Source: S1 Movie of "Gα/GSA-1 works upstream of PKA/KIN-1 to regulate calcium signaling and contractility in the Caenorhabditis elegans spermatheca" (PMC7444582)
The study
The authors use RNAi and mutants in the nematode Caenorhabditis elegans to test how G-protein and protein kinase A signalling affect calcium and contractility in the spermatheca, the contractile tube where oocytes are fertilised. It has a distal neck (gonad-arm side), a central bag and a spermatheca-uterine (sp-ut) valve.

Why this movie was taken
It is the control, one ovulation in a wild type adult hermaphrodite fed empty-vector RNAi bacteria and immobilised with polystyrene beads. The spermatheca expresses the calcium sensor GCaMP3 (brighter when calcium rises). Widefield fluorescence, 60x objective, single panel, false colour apparently running from black/blue (low) through purple and orange to yellow/white (high). One frame per second, printed clock 0 to 490 s, recording starts before oocyte entry. Scale bar 10 µm. Frames were rotated and registered, so black edges are not tissue. Orientation is uncertain: the caption puts the distal, oocyte-entry side on the right, but the methods say the sp-ut valve is on the right.

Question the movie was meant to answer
When and where does calcium change in the spermatheca during a control ovulation, and how does the tissue's shape change?

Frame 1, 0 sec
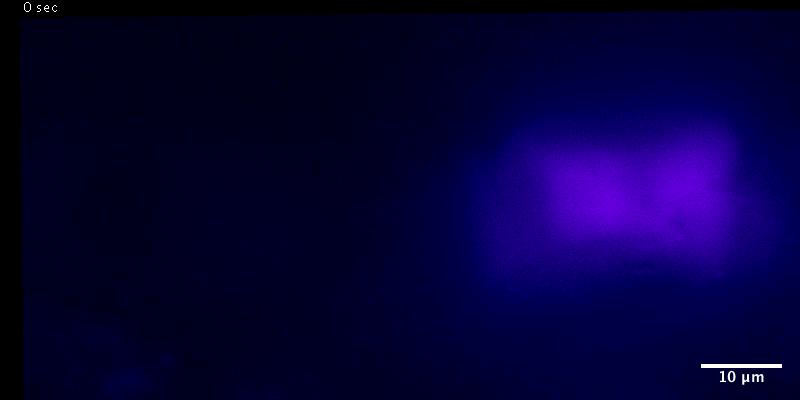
The spermatheca is at rest and apparently empty, a folded tube waiting for an oocyte. Its wall is a single layer of contractile, muscle-like epithelial cells, with a distal neck and a central bag leading to the sp-ut valve. From other work, ovulation begins when contracting gonadal sheath cells pull the neck open over the oocyte. The oocyte stretches the bag and is fertilised by the sperm stored there. Phospholipase C makes IP3, which releases calcium from the ER. Calcium (through myosin light chain kinase) and Rho signalling activate myosin on the actin bundles, so the bag squeezes the embryo through the opened valve into the uterus. The study asks how G-protein and PKA signalling tune this calcium; this control sets the normal timing.

GCaMP3 is low and fairly even here, indicating low resting calcium with no pulse or wave under way. The labelled tissue is compact, about 30-35 µm long, with no oocyte-shaped bulge. Its two slightly brighter lobes are probably folded, overlapping walls, since widefield signal also rises with tissue thickness. The dark region beside it is unlabelled, so neither oocyte nor uterus can be identified, and this frame cannot settle which end is the neck.

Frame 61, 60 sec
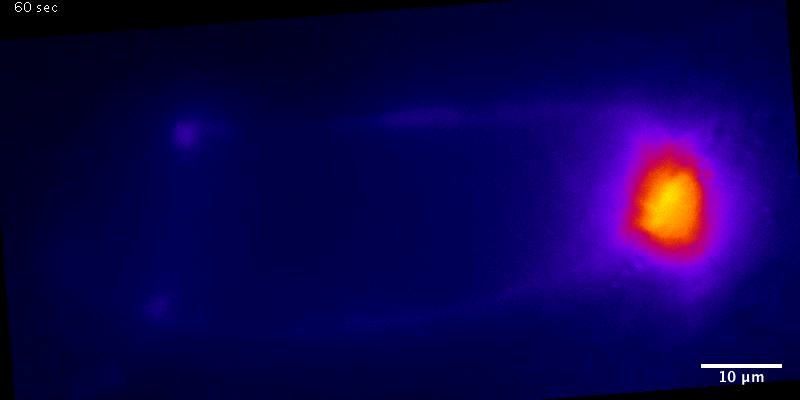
The oocyte has entered the spermatheca, and calcium has risen sharply at the far end, almost certainly the sp-ut valve. For about 40 s, the entry end only stretched and flared while GCaMP3 stayed low, probably because sheath cells were drawing the neck over the oocyte. From about 40 s, and mostly by 50 s, the folded bag opened into thin walls around an unlabelled, oocyte-sized space. The walls' dimming probably reflects unfolding and thinning more than falling calcium.

The valve end stayed dim until about 55 s, then brightened roughly fourfold by 60 s with little change in its bulk, so this is a real calcium rise following entry. In other wild type animals GCaMP3 at the valve also rises as soon as the oocyte enters (PMC7340503). The rise would suit a constricting valve that holds the oocyte while the bag stays quiet, but constriction is not visible here. Stretch or contact may trigger it through IP3-driven ER release, though that is not tested here.

Two spots about 21 µm apart are probably the neck rim in section, still open. The entry direction supports the methods' orientation, with the valve opposite the entry side.

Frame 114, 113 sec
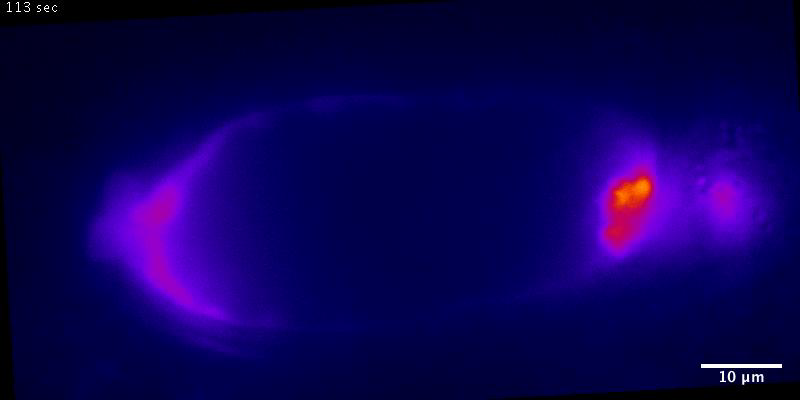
The neck has closed behind the oocyte, enclosing it, and a second calcium rise has begun at the valve end. The two rim spots drew steadily together, from about 21 µm apart to nearly touching by 95 s, then merged into a closed cap with a small knob of neck tissue outside. This supports reading them as the neck rim, with the valve opposite. Closure probably reflects actomyosin constriction of distal cells. GCaMP3 brightens there gradually, but gathered, overlapping tissue adds to the signal, so the calcium rise may be modest.

The first valve pulse was transient: still strong at 69 s, it had largely faded by 86 s. Between 104 and 113 s a sharper rise appeared on the oocyte-facing side of the valve region, probably in proximal bag cells, while the outer spot stayed nearly unchanged. The middle walls remain dim and stretched, so no bag-wide wave is visible yet. Stretch-linked ER release is a plausible trigger, and fertilisation cannot be seen.

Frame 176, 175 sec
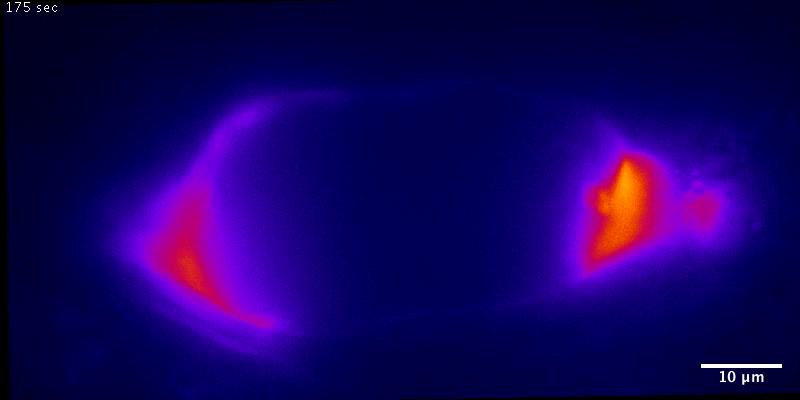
Calcium now pulses at both ends of the spermatheca as these ends gather around the oocyte. At the valve-facing end of the bag, the second rise eased slightly until about 144 s, then strengthened and spread through a broader mass of cells by 175 s. The valve spot beyond it changed little in brightness but lies closer.

The closed distal end thickened into a wedge and absorbed its knob as GCaMP3 climbed until about 155 s. Bunched tissue contributes to that slow gain, but a dip at 160-166 s and a rebound peaking near 173 s, with little change in bulk, indicate real calcium pulses about 18 s apart. The rebound also lights the adjoining bag walls on both sides, suggesting spread from the distal cells, perhaps through gap junctions or shared IP3 signalling. The proximal end held its level through the distal dip, so the two ends do not rise and fall in unison. In other wild type ovulations, distal and proximal pulses alternate (PMC12645292); two distal pulses are too few to tell here.

The enclosed space is roughly 10% shorter, consistent with actomyosin contraction at the ends. The mid-bag stays dim and stretched, and no exit is visible.

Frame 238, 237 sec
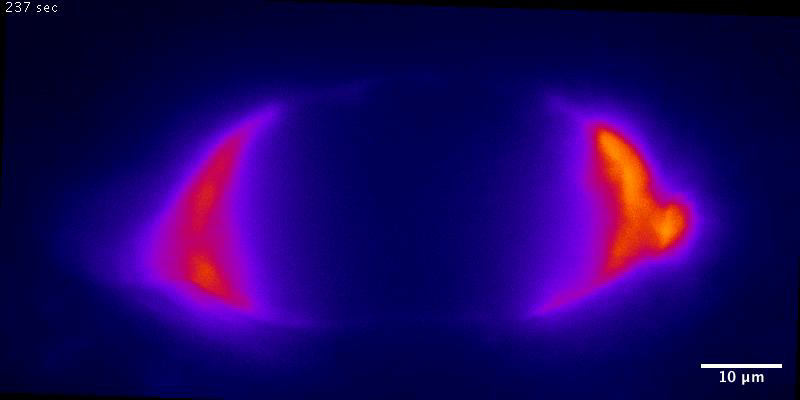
The spermatheca has settled into rhythmic calcium pulses, with its two ends firing in turn while the oocyte, or newly formed embryo, stays inside. Since 175 s the distal cells have pulsed five times, peaking near 185, 197, 206, 219 and 233 s, or every 9-14 s. The 219 s pulse is the strongest, and between some pulses GCaMP3 falls by up to a third. The cap keeps its shape through each cycle, so these are real calcium oscillations, probably repeated IP3-driven release and reuptake.

The proximal bag stays high but ripples by some 5-10%, usually peaking 6-8 s after a distal pulse. The ends therefore alternate rather than run independently, as reported for other wild type ovulations (PMC12645292). A signal may travel through the dim middle, or each squeeze may stretch the other end; tissue movement could add to the small proximal ripple.

At the valve end, the bulky cell mass thinned into a cup around the oocyte and extended along the bag wall. Probably the distal squeeze presses the oocyte into this folded tissue. The valve spot drew in along the tube from about 10 to 5 µm from the bag mass and brightened steadily after 206 s. Overlap with the bag adds signal, but its bright core suggests a renewed valve calcium rise, probably with constriction.

The enclosed space is about 5% shorter, as if end-on contraction is rounding the oocyte. The mid-bag remains dim, and nothing has left.

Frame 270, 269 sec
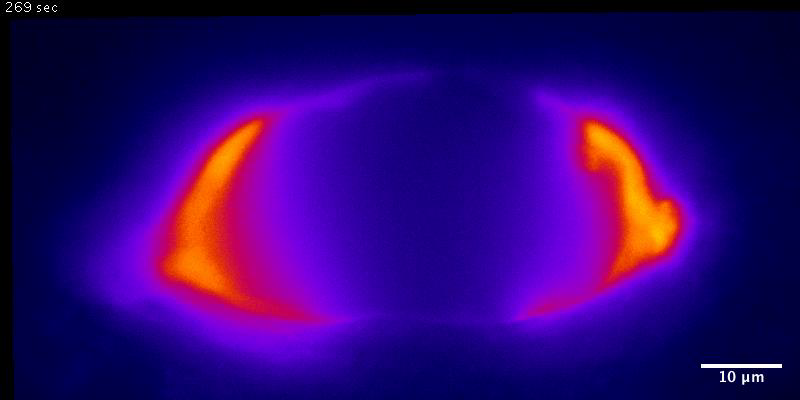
The spermatheca is moving from pulses confined to its ends toward calcium signalling across the bag. After the 233 s pulse, distal calcium stops dropping into deep troughs and holds a plateau to about 250 s. It then climbs by roughly a third over 20 s, filling the cap by 269 s with little change in its bulk, so this is a real calcium rise. The pause suggests release and reuptake were briefly balanced before release won.

This rise travels. Along one bag wall it peaks in the cap at about 265 s and some 20 µm nearer the mid-bag at 269 s, a speed near 5 µm/s; the opposite wall is still brightening. This fits distal-to-proximal spread, probably through IP3-driven ER release and cell coupling, although a staggered rise in each cell could look similar. The stretched mid-bag lifts above its earlier dim level for the first time, modestly and partly from out-of-focus glow.

At the other end, the valve spot merges with the proximal bag and brightens gradually. A small inward fold reappears in the cup, suggesting gathering tissue. The spermatheca is only slightly shorter, so the stronger calcium has yet to produce a large squeeze. The embryo remains enclosed, with no sign of valve opening.

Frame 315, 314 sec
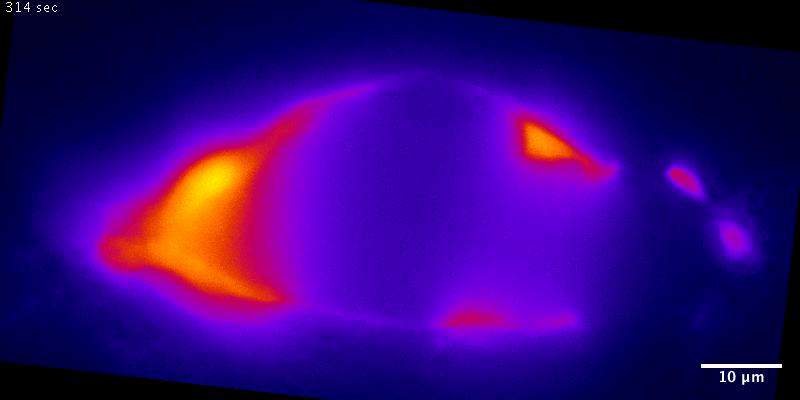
The sp-ut valve is giving way, and the embryo is probably starting to leave toward the uterus as the distal bag squeezes behind it. From 276 to 299 s the proximal wall thins and the valve flattens against the embryo while staying bright. The wall then parts quickly: a gap appears between the valve and one proximal wall at about 306 s. The valve stays joined to the other lip as a bright bar until about 312 s, then detaches. By 314 s the lips are nearly 20 µm apart and the bar has become two dim spots, probably displaced valve tissue. Their dimming could reflect falling calcium as the valve relaxes, but stretch and focus contribute.

Distal calcium keeps pulsing, with peaks near 281, 298 and 313 s and troughs near 274, 288 and 304 s; the last peak is the highest. The first two pulses run from the cap along the bag walls to the mid-bag at roughly 4-7 µm/s, so distal cells are pacing repeated distal-to-proximal waves, probably through coupled IP3-driven release. The waves weaken as they travel, and the mid-bag stays comparatively dim. Opening begins just after a distal trough and widens during the final rise, so no calcium peak directly marks it.

The cap meanwhile narrows into a thick cone with a projecting neck, which fits actomyosin contraction driving the embryo away from the closed neck; gathered tissue adds signal. Opening opposite the entry side further supports the methods' orientation.

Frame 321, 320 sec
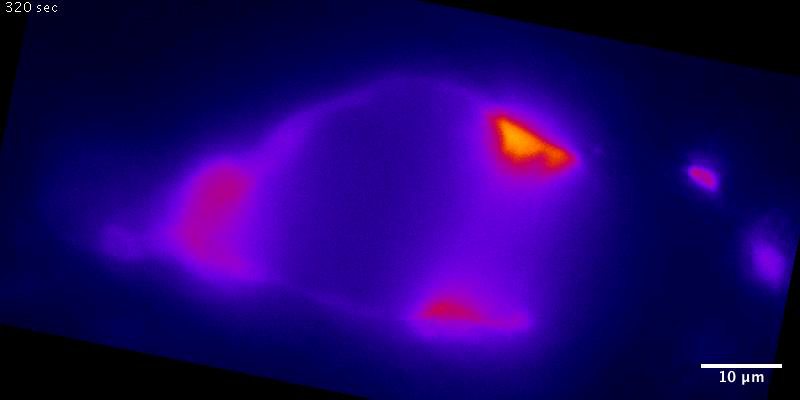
The distal spermatheca rapidly lowers its calcium while the embryo keeps moving out through the open proximal end. From 314 to 320 s, GCaMP3 falls at every step across the distal cap and most completely in the neck, with cap and neck passing half-way together near 317 s. The cap stays wedge-shaped, so this is mostly a true calcium fall, although slight defocus may add to it. The ER is probably taking calcium back up through SERCA as IP3-driven release wanes. Easing wall stretch could contribute. The fall is much deeper than the troughs between earlier pulses, so the distal rhythm has been interrupted.

Exit does not stall: the proximal lips slide back 4-6 µm over the embryo, and their distance from the nearer displaced valve spot grows from about 9 to 15 µm. The two valve spots also spread from roughly 9 to 13 µm apart, probably pushed aside by the unlabelled embryo. Residual myosin activity or recoil of stretched walls could sustain this movement. The proximal lips stay bright, one slightly brighter, perhaps from gathering tissue, so proximal calcium does not follow the distal fall.

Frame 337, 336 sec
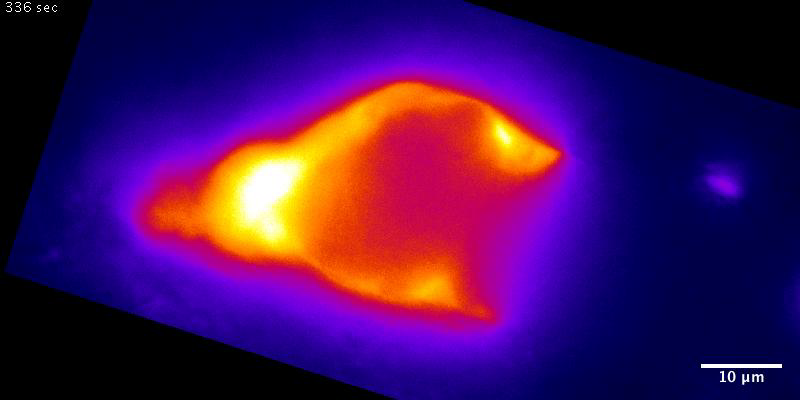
The spermatheca fires its strongest, most bag-wide calcium surge yet while the embryo is leaving. Distal GCaMP3 keeps falling until about 325 s, then recovers by 328 s in the cap and especially along one adjoining bag wall. By 331 s that wall is bright to mid-bag; by 333 s both walls and the cap are high. The neck lights last, by 336 s, so the signal spreads both toward the exit and back into the neck. The wall's outline changes little, so this is a true rise, though out-of-focus glow inflates the centre. Coupled IP3-driven ER release is a plausible mechanism, perhaps primed by store refilling during the trough.

The proximal lips, already high, gain less. The nearer valve spot dims slightly and takes no part, consistent with a relaxed valve.

The bag shortens about 10%, mostly before the surge, so earlier contraction or recoil drove that movement. The lips' retreat has slowed; the new calcium probably renews myosin force to finish expulsion.

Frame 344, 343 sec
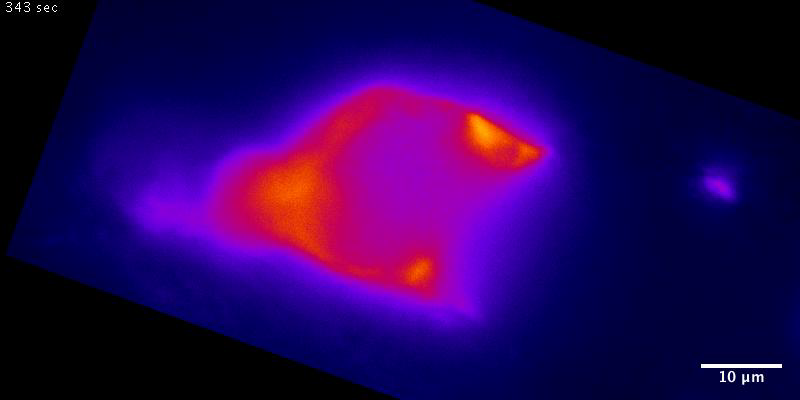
The spermatheca is ending its bag-wide calcium surge, clearing calcium from the bag and neck within seconds. GCaMP3 holds near its peak until 338 s, then falls steeply and almost together in the cap, both walls and the neck, reaching half-way at 340-341 s. The neck, last to light up, drops closest to baseline. The cap keeps its wedge shape, so this is mainly a true calcium fall, although the distal end also blurs slightly. As after 314 s, waning IP3-driven release and SERCA uptake are likely. This surge came about 23 s after the previous distal peak, a longer gap than the 12-17 s between the pulses before the exit opened, so the cycle is not a fixed clock. The deep trough before it may have delayed the next release.

The proximal lips fade least, one remaining the brightest tissue and the other shrinking to a small focus, while the displaced valve spot barely changes. The lips joined the surge but cleared calcium less completely than the distal cells, perhaps through weaker uptake or continued release.

The lips retreat only about 1-1.5 µm relative to that spot, with their opening still near 22 µm. The surge has not yet produced a large squeeze; myosin force may lag or outlast calcium. Exit appears unfinished, though the embryo itself is unlabelled.

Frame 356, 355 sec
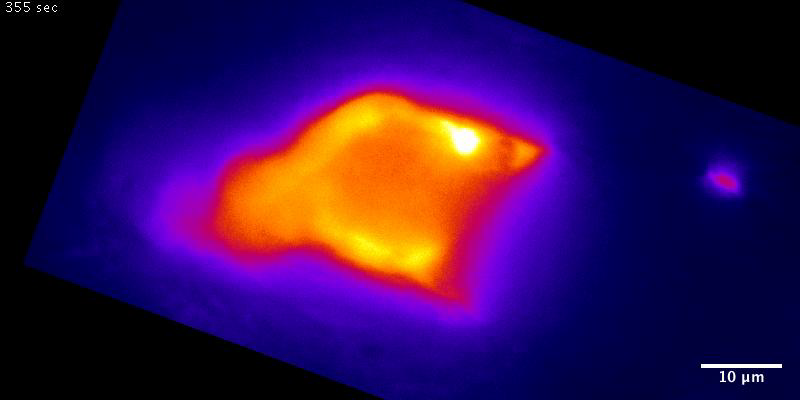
The bag fires a second tissue-wide calcium surge, longer than the one near 336 s and centred nearer the exit, and the distal neck follows late. At 345 s GCaMP3 rises first along one bag wall and its proximal lip. By 347 s the mid-bag and both walls are high, and by 349 s one lip holds a very intense focus. The neck stays low until about 351 s and only its base is filled by 355 s, so the signal spreads from bag to neck, opposite to the distal-to-proximal waves before exit. Coupled IP3-driven ER release could explain this, with neck cells less excitable or recovering more slowly.

The mid-bag is brighter than in the previous surge, but the distal cap is clearly dimmer, and the tissue as a whole carries somewhat less signal. The lead has therefore passed from the distal cells to the bag and its exit rim. The bag also stays near its peak for at least 6 s, perhaps because release outpaces SERCA uptake. Only about 15 s separates the two surges, shorter than the gap before the first.

The bag outline barely changes and the lips retreat only about 1 µm, so this is a true calcium rise with little added squeeze yet. The lip foci lie about 3 µm closer together, possibly early narrowing. The displaced valve spot brightens only slightly at the end, possibly from sharper focus.

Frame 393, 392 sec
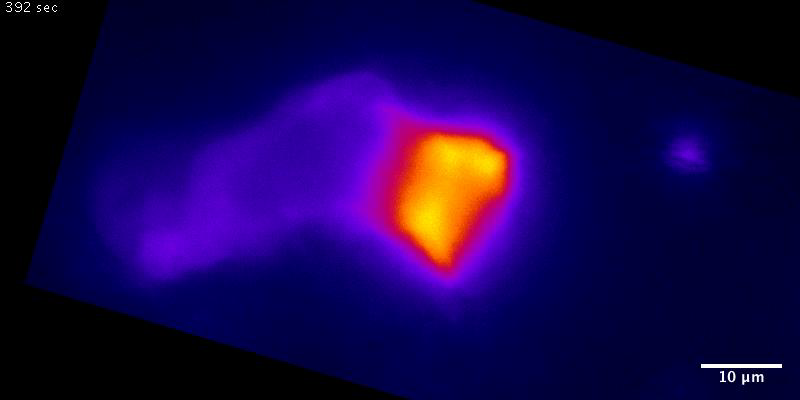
The distal spermatheca is switching off after a prolonged calcium surge, while the proximal bag stays active and gathers inward. The bag stays high until about 367 s, a plateau of some 20 s. GCaMP3 then falls first between the neck and mid-bag, and the fall moves proximally, confining strong signal to roughly the last 14 µm by 392 s. The silent walls keep much of their outline, so this is a true calcium fall, probably from waning IP3-driven release and SERCA uptake.

The neck, late to fill, lights to its tip by 361-367 s and is the last distal part to fade, so it lags in both phases; this favours delayed activation over simply weaker excitability.

The lips narrow from about 22 to 17 µm apart, mostly after 367 s, probably through sustained actomyosin contraction. They stay about 22 µm from the dim valve spot, so retreat has stopped. The unlabelled embryo has probably cleared most of the bag, letting the proximal rim close behind it; gathered tissue may inflate the signal there.

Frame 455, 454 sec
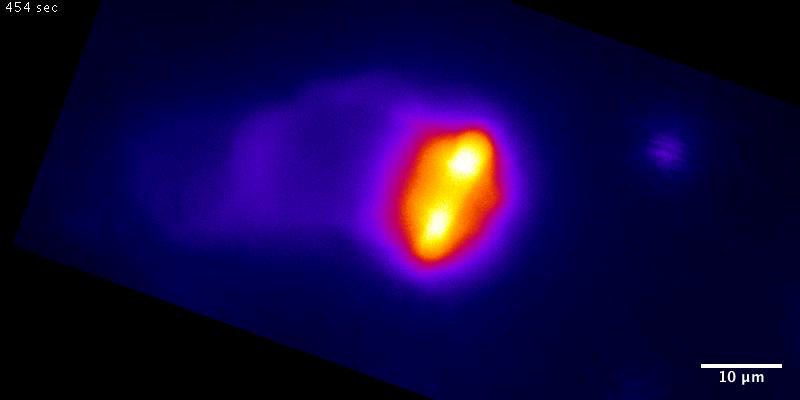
The proximal bag is holding a sustained calcium rise and drawing its exit rim together, while the distal bag and neck stay quiet. The residual neck signal fades by 402 s and the distal walls dim further, with no new surge. Loss of stretch after expulsion could explain that quiet, though blurring distal outlines make small changes there uncertain.

The two proximal foci brighten and move from about 10 to 8 µm apart by 420 s, then change little. The bright mass becomes about 10% narrower along the tube and more compact at a similar length, as expected for sustained actomyosin squeezing. Gathered tissue adds signal, but the persistent high GCaMP3 fits continued ER release that outweighs uptake, rather than the earlier seconds-long pulses.

The presumed valve spot remains dim and drifts about 2-3 µm back toward the bag, probably passive recoil after the embryo passed. A fold in the distal wall moves several micrometres toward the proximal bag, consistent with an emptying, collapsing tube. Most or all of the embryo has probably left, but it is unlabelled, and the bag has not fully reset.

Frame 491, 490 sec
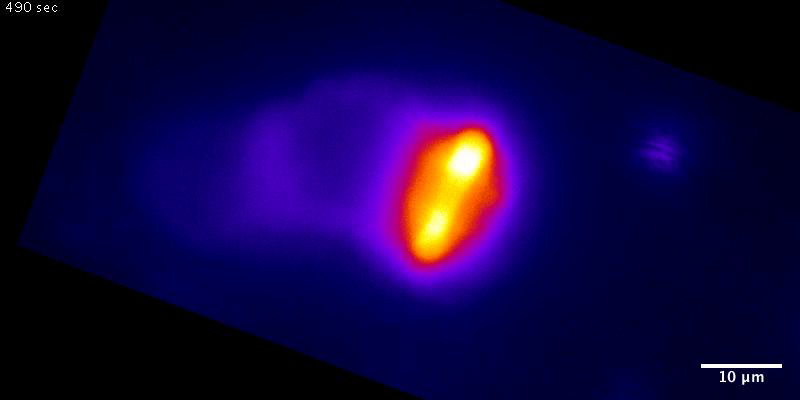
The spermatheca ends the recording in a post-expulsion holding state: the proximal bag keeps its calcium high and its exit rim gathered, while the distal bag and neck stay quiet. Over these 36 s the GCaMP3-bright mass thins by a further 10% or so along the tube, but its two foci do not approach and end about 9 µm apart, so rim closure has stalled. One focus enlarges slightly, perhaps through local calcium or tissue gathering; its core is near the display maximum, so a further rise could be hidden. Sustained ER release, balanced by uptake, probably keeps myosin active as a tonic constriction that could stop the embryo slipping back.

The distal wall fold creeps about 2 µm toward the proximal bag, and no new pulse appears, which fits passive collapse of an emptied tube. The presumed valve spot drifts back by under 1 µm and still lies about 20 µm from the rim, so the valve has not visibly re-formed against the bag, or that spot is only part of it. In other wild type animals GCaMP3 falls to its basal level after expulsion (PMC7340503). Here only the distal tissue has done so, so proximal recovery takes longer than this recording, and the unlabelled embryo's full exit remains an inference.

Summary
The spermatheca is a contractile tube that takes in an oocyte, holds it and expels the embryo. In other work, IP3-driven ER calcium release and Rho signalling activate myosin in its wall. Here it began folded, with low GCaMP3 signal. By 50 s an unlabelled oocyte had largely stretched it open, and the presumed sp-ut valve pulsed from about 55 s, fading by 86 s. The neck closed between about 95 and 113 s. From about 155 s the distal cells pulsed repeatedly, every 9-18 s, and smaller proximal peaks usually followed 6-8 s later (175 and 237 s), while the mid-bag stayed dim and the chamber shortened. From about 265 s distal pulses travelled along the bag walls toward the exit at about 5 µm/s (269 s). The proximal end parted at 306-314 s, and its lips slid back over the presumed embryo as distal calcium fell (320 s). Bag-wide surges followed near 336 s and from about 347 to 367 s (355 s). Calcium then cleared from the distal bag and neck, but stayed high in the gathered proximal bag through 490 s. Emptying is inferred, because the embryo is unlabelled.

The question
The movie answers this partly: clearly for the order of calcium events, less so for their link to shape. Calcium is low at rest (0 s), rises at the valve after entry (60 s), oscillates in alternation at the two ends (175-237 s), runs as distal-to-proximal waves (269-314 s), becomes bag-wide only during exit (336 and 355 s), and ends as a proximal hold (490 s). Alternating distal and proximal pulses, with distal pulses growing as the embryo exits, are also reported in other wild type ovulations (PMC12645292). The tissue unfolds and stretches, closes its neck, shortens, opens proximally (314-320 s), then narrows its exit rim. One animal cannot show normal variability or causation. Widefield signal also includes tissue thickness and focus, and neither the embryo nor the valve is separately marked. Oocyte entry opposite the opening end supports the methods' orientation.

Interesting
1. The direction of spread reverses during exit. Before opening, waves ran from the distal cells toward the mid-bag; in the surges at 336 and 355 s the bag rose first and the neck last, and the neck also faded last of the distal tissue after 367 s. A slower or higher release threshold in neck cells, or weak coupling, could keep the neck from opening early or allowing backflow. The order is fairly certain, its cause is not. Test with fast confocal imaging of a calcium sensor plus a calcium-insensitive marker, and with weakened gap junctions.

2. Proximal calcium persists for over a minute after distal calcium falls, although GCaMP3 is reported to return to basal level after expulsion (PMC7340503). This could be a tonic constriction that stops the embryo slipping back. The persistence is certain, though gathered tissue adds signal; the function is a guess. Test by imaging longer with a labelled embryo and lowering calcium proximally, for example with a locally expressed buffer.

3. Calcium and movement are poorly matched: the exit began to open just after a distal trough (304-306 s), and the lips retreated 4-6 µm while distal calcium fell (314-320 s), yet moved little during the larger surges. Stored elastic force, lasting myosin activity or sheath and uterine pull could contribute. Confidence is moderate. Test by imaging myosin with calcium, and by laser-cutting the wall to measure tension.

